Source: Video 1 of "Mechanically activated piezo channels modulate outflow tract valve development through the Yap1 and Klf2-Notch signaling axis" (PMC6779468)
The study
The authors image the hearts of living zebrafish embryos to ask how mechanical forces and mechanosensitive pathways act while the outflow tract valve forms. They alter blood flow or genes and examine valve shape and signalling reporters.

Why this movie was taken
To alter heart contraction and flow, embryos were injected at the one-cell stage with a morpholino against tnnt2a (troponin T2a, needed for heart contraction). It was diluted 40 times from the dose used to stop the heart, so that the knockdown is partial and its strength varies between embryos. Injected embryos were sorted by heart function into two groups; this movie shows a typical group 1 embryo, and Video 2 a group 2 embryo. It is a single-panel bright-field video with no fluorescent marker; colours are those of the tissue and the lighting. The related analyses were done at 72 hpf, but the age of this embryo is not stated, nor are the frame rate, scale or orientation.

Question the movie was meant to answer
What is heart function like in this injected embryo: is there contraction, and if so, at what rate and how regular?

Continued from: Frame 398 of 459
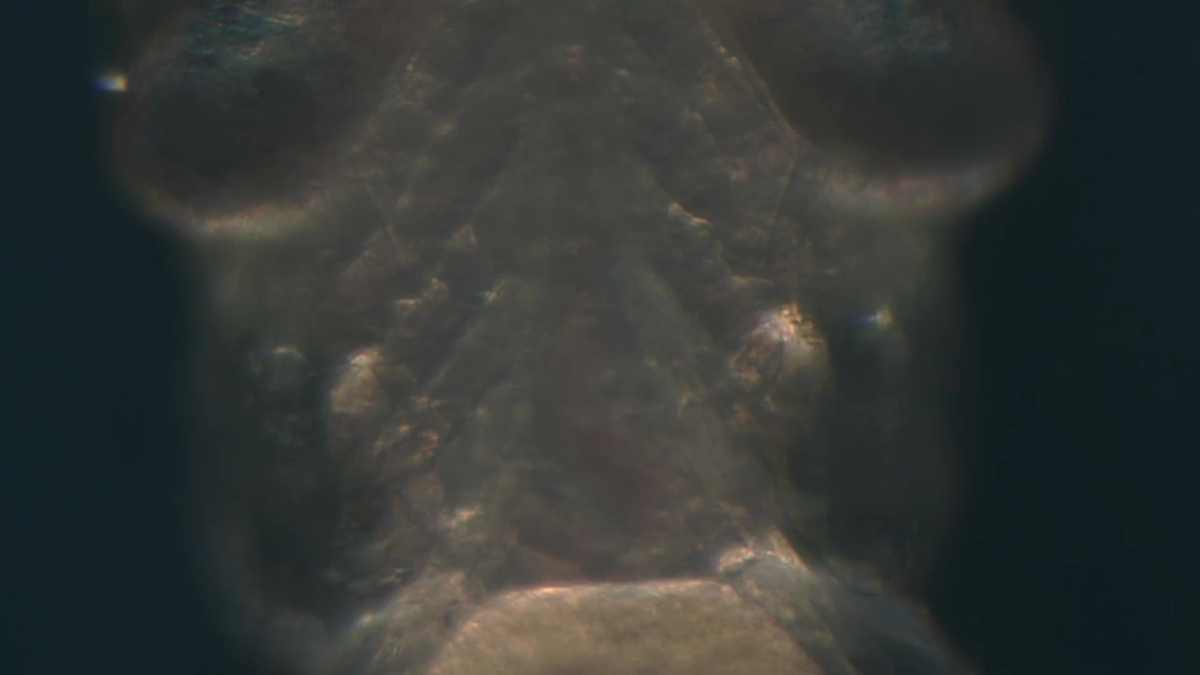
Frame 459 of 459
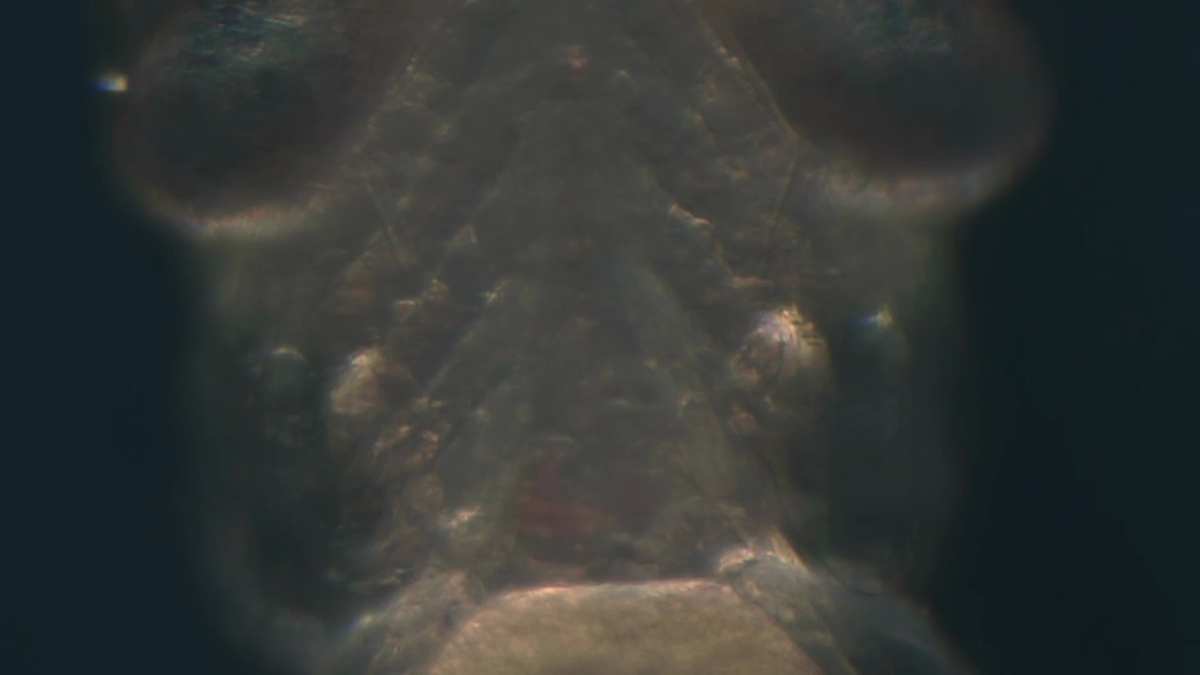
The heart ends the movie full and about to pump again: the atrium holds a broad pool of blood reaching toward the ventricle, where a faint tint suggests early filling, passive or at the onset of atrial contraction. In the latest cycle the atrium loses nearly all its blood within two frames as the ventricle fills. The ventricle clears over the next four or five frames, overlapping the start of slower atrial refilling. As it clears, the bright tip at its front disappears, the midline tract ahead tints briefly and the spot farther forward follows. This order favours ejection into the outflow tract, though the heart's base may also move.

Atrial emptying near frame 446 follows the one near 395 by about 51 frames, or four beats. From frame 14, 33 beats would average 13.1 frames, and chamber filling now matches 13 frames ago. Residual troponin T thus probably sustains coordinated, nearly regular contraction without visible fatigue in the cycles sampled. Beats per minute, and any mild weakness, remain unknown without a frame rate and control.

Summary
In this embryo, residual troponin T probably still couples calcium to force in both chambers, because the heart moves blood in an ordered cycle throughout the movie. The walls are indistinct, so contraction is inferred from the haemoglobin tint. The atrium, provisionally the patch beside the yolk, gains most of its blood over five or six frames and continues to fill slowly until the next beat. It then loses most of it within one to three frames (first near frame 14) as the ventricle beside and ahead of it fills. The ventricle ejects over the next four or five frames (96, 319) while the atrium begins refilling. This order fits a pacemaker at the inflow and delayed conduction to the ventricle.

Each ejection is followed by a pulse of tint along a narrow midline tract ahead of the ventricle, which peaks about two to three frames after the ventricle is fullest and progressively later farther forward. This is best read as blood passing through the outflow tract into the ventral aorta, which by 72 hpf is a single midline vessel (PMC13195751). The developing outflow valve therefore probably still feels cyclic flow.

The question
Contraction is clearly present, and in every one of about 35 beats atrial emptying is followed by ventricular ejection. The rhythm is regular: atrial emptyings near frames 14, 92, 158, 237, 315, 395 and 446 are whole numbers of beats apart, and all the beats between them fit one per 13.1 frames, with no pause, dropped beat or drift. Individual intervals vary by about 5%, which is about the limit of the sampling, because one image in six repeats the one before it. Ventricular filling is unchanged from the first quarter of the movie to the last, and atrial filling nearly so.

The rate is known firmly only in frames: beats per minute are 60 times the frame rate divided by 13.1. The repeated images suggest that a slower recording was converted to a faster playback rate, such as 25 to 30 frames per second. If the movie plays in real time at 30, which is a guess, the heart beats at about 2.3 Hz, or 137 beats per minute. On that assumption the group 2 heart in Video 2, at about 17 frames per beat, runs at about 1.8 Hz, consistent with its stated rate below 2 Hz; per frame of file, this heart beats about 1.3 times as fast. Uninjected embryos reached about 210 beats per minute at 28 °C around 72 hpf in other work (PMC7005164), and partial tnnt2a knockdown lowered heart rate (PMC3825550). Age, temperature and anaesthesia are not stated here, so without an uninjected control neither normal nor reduced rate or strength can be claimed. Nor does this show how much troponin T was lost.

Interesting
1. The ventricle gains faint tint a frame or two before the atrium starts to empty (frames 157, 394, 459), and this recurs in the average beat. It could be passive filling before atrial contraction, or the onset of contraction itself. Confidence is low to moderate, as the chambers may overlap in this view. High-speed imaging of labelled red cells and myocardium would separate these.

2. The front of the yolk moves with each beat while the jaw on either side stays still. It lies farthest back when the ventricle is full and farthest forward near the end of ejection, when the tissue ahead of the heart is drawn backward. The shrinking ventricle may pull both neighbours inward, so the beat would deform tissue beyond its own walls. The motion is small but fairly certain, its cause less so. Tracking these edges against wall motion, then stopping the heart reversibly, would test this.

3. The midline tract pales completely between beats, and the ventricle stays pale after ejection until just before the atrium empties, so no large reflux from the outflow tract is visible. The spot at the tract's forward end is a poorer marker, because it can brighten while the ventricle is still filling (frame 241). Confidence in pulsatile outflow is fairly high: the tissue here moves too little to produce the tint. A small leak would be missed. Red-cell velocimetry with an endothelial marker would measure the flow and reveal backflow.

